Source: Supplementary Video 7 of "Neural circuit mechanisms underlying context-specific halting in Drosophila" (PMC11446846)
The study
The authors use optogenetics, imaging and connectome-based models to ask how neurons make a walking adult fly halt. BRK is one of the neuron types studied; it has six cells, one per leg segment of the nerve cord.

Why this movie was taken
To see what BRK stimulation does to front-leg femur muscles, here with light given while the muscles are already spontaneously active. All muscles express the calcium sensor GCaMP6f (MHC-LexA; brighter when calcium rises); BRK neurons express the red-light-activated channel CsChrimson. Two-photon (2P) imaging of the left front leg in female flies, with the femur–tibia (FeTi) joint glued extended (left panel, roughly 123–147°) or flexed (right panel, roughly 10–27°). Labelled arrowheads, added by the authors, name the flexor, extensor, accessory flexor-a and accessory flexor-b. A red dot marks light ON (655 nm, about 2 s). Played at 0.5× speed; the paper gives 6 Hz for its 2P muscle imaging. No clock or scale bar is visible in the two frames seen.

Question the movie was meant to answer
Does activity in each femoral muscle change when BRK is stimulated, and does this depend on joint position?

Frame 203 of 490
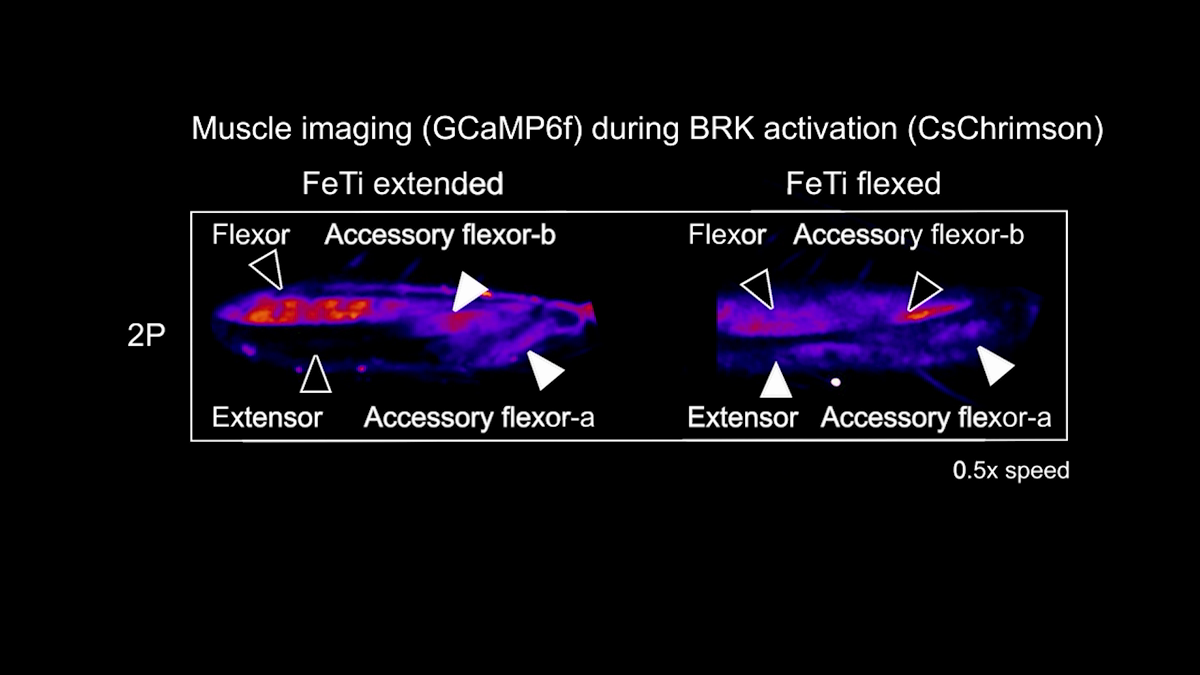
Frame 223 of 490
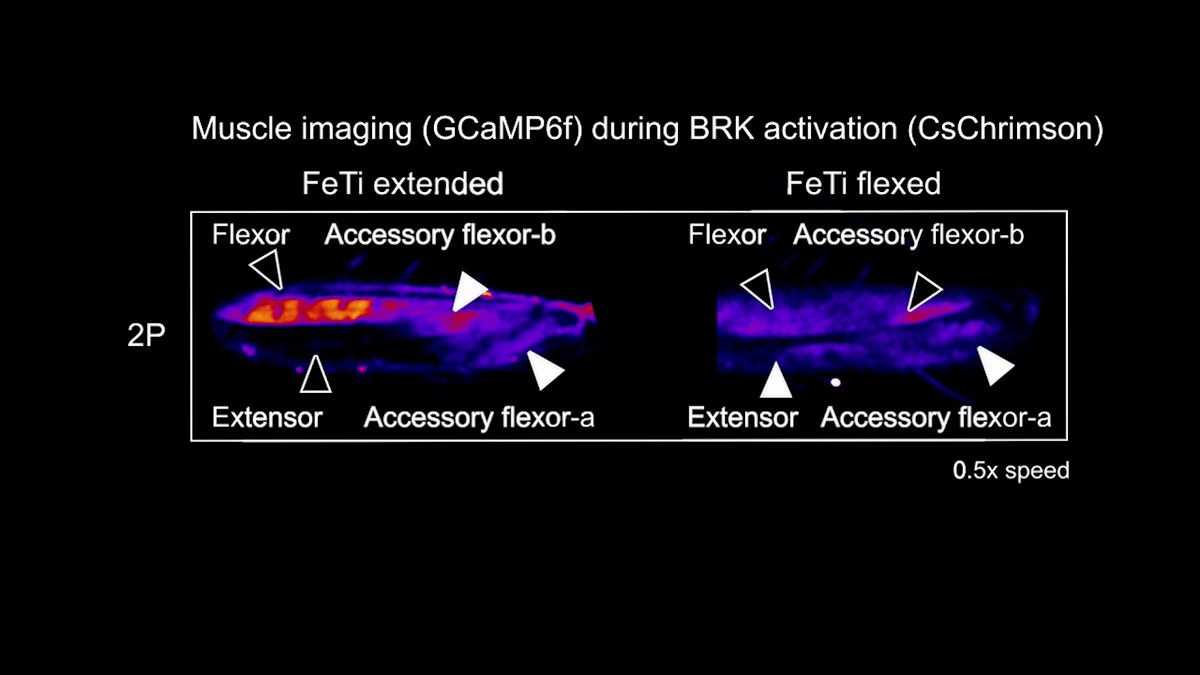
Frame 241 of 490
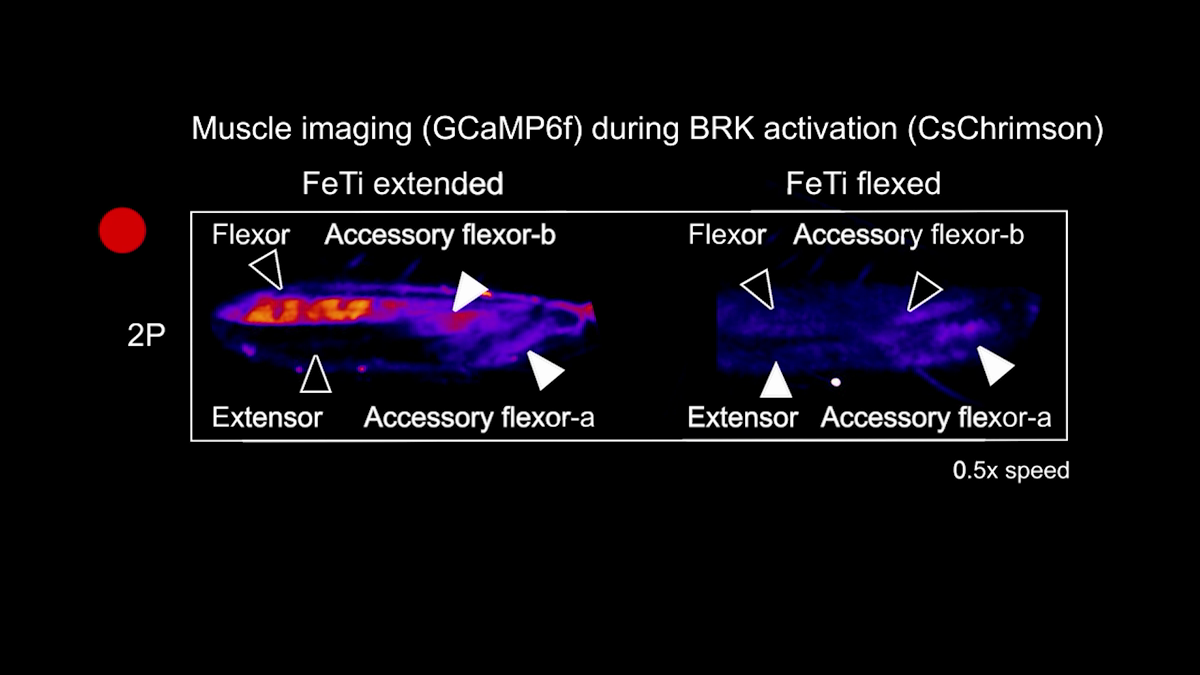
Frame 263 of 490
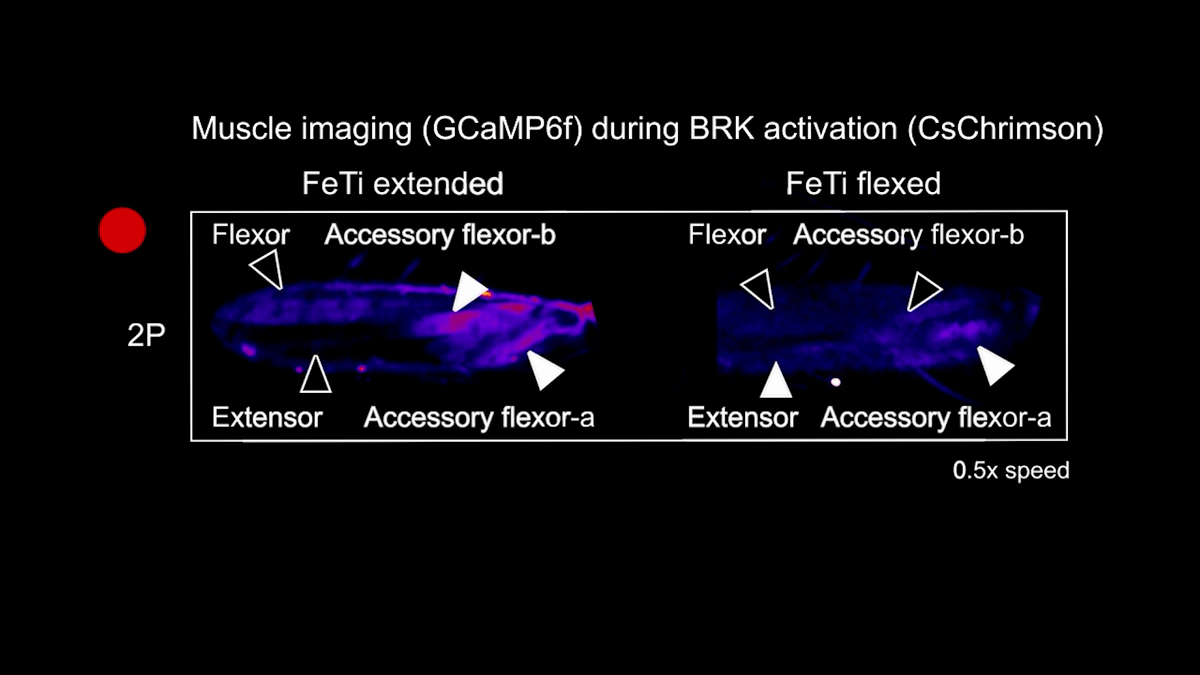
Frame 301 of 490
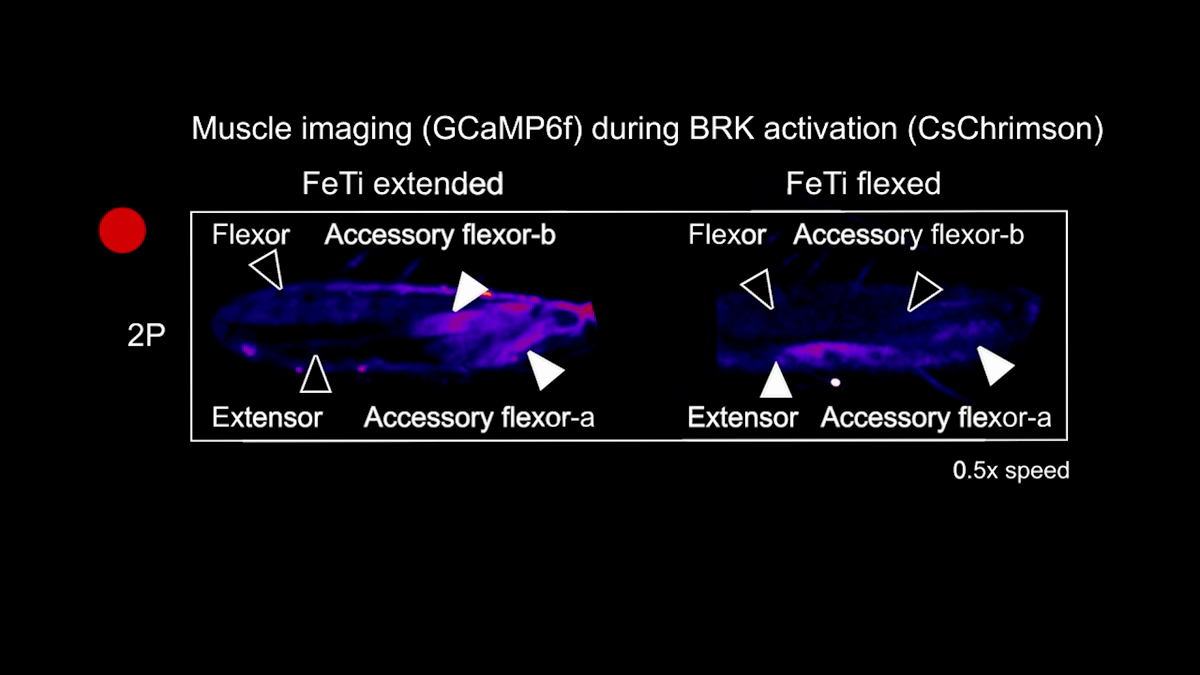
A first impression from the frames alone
BRK light coincides with loss of the main flexor but not of its accessory synergists. Frames: the main flexor goes from its brightest state to nearly dark over a few images, while accessory flexors-a and -b stay bright and the cuticle is constant. Inference: BRK circuits may withdraw drive from motor neurons for strong flexion while sparing or driving motor neurons of the small flexors, so halting would reorganise one functional muscle group rather than relax it or co-contract everything. The caveat is strong: a similar spontaneous main flexor drop occurs around frames 143-162, and the first decline falls within one image of light onset.

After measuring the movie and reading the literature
Brake neurons quiet strong flexor, keep its helpers
In one extended fly leg already pulling hard, the big leg-bending muscle went quiet during brake-neuron light while its small helper muscles stayed active, an effect the paper itself already reports and plots with control flies.

What this clip cannot show comes first: it holds 1 light event in 1 extended leg, with no control fly and no motor neuron recording, so it cannot by itself establish cause or mechanism.

A fly that stops walking must still hold its legs. BRK neurons are proposed to act as a brake. Here BRK was activated while front-leg muscles were already active, and the first reader saw the large tibia flexor go dark while the small accessory flexors stayed lit.

That observation is real. A new image appears every 20 frames and the light mark spans frames 241-360. The main flexor reads 127 before light, then 58, 26, 16 and 11. By frame 311 the flexor is at 9% of its starting value, accessory-b at 73% and accessory-a at 104%. The cuticle neither moves nor dims. Accessory signal collapses only after the light ends.

Several measurements count against a light effect in this clip. An equally steep and selective flexor drop occurs without light (ratio 0.37 against 0.46), and 1 of the 6 pre-light image steps is such a drop. The flexed-leg flexor started falling one image before light, and accessory-a in that leg fell from 33 to 18 during light. The accessories in the extended leg were already active and barely rose at light onset. Two-photon control flies often responded to the LED itself. What sets the light period apart is only that the flexor did not recover.

The paper supplies the missing control. Its text says BRK inhibits highly active muscles and activates specific ones, citing this movie. Extended Data Fig. 7a,b, with 5-9 flies per group, shows control muscles staying active through the light, while the BRK extended-leg flexor returns to baseline and both accessories remain partly raised. Under FG, another halting neuron, all four muscles fall together. So losing the flexor is not peculiar to BRK; keeping the accessories is. In Video 6, from rest, light recruits the accessories in 2 of 2 extended sequences, with the flexor nearly silent in the one where it could be measured.

Reorganisation of the flexor group, rather than relaxation or blanket co-contraction, is therefore the authors' own conclusion for the glued front leg. The mechanism is untested. Extended Data Fig. 9f links BRK's targets to accessory flexor motor neurons, but active inhibition, lost excitation, and strong units dropping out first under the size principle (PMC7347388) all remain possible. The finding is sound but already reported.

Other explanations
1. Chance end of a spontaneous burst. For: a drop in 1 of 6 pre-light steps, equally steep; flexed-panel fall began before light. Against: no recovery during light; control plateau in Extended Data Fig. 7a,b. About 0.2 for this event, about 0.05 for the paper's group effect.
2. Response to seeing the LED. For: Methods say 2P control flies in darkness often responded to it. Against: 1P controls did not and BRK 1P flies show the effect. About 0.15 as a contributor to this 2P event, about 0.03 for the group effect.
3. All muscles switched off together, with slow calcium decay in accessories. For: accessory-b declines during light. Against: accessory-b falls 41, 22, 3 in successive images after light off, and accessory-a holds 47-53 during light. About 0.04.
4. Motion, focus, bleaching or display change. Against: zero displacement, constant cuticle and tip. About 0.01.
5. Size-principle derecruitment, strong units dropping first as shared drive falls. For: slow units normally outlast fast ones in recruitment order (PMC7347388), and the spontaneous dip shows the same selectivity without light. Against: BRK recruits accessories from rest. Compatible with the best explanation as its mechanism; about 0.35, untested.

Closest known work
PMC11446846 (source; opened): same movie, same claim, with group data and controls. Left open: whether main flexor motor neurons are inhibited or only lose excitation.
PMC7347388 (size principle for fly leg motor neurons; opened at passages): nearest other paper opened. Same: tibia flexor pool made of fast, intermediate and slow units with partly separate input. Differs: no halting neuron; the reported order violation appears as suppressed slow neurons during leg shaking, the opposite direction.
PMC12844901 (inhibitory circuits in fly grooming) and PMC6736843 (C. elegans RIS stop neuron keeping muscle tone): search abstracts only, not opened.
Nothing is left as new at the muscle level.

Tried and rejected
Motion, focus and rescaling: rejected. First colour-table inversion: poor fit (residual about 32), refitted. A rate of flexor fall special to light: rejected, the spontaneous fall is as fast. Slow calcium decay alone in accessories: rejected. Flexed panel as a second clean example: rejected, its decline starts before light and accessory-a falls during it. Flexor in 1P Video 6: not usable, the region lay mostly outside the image.

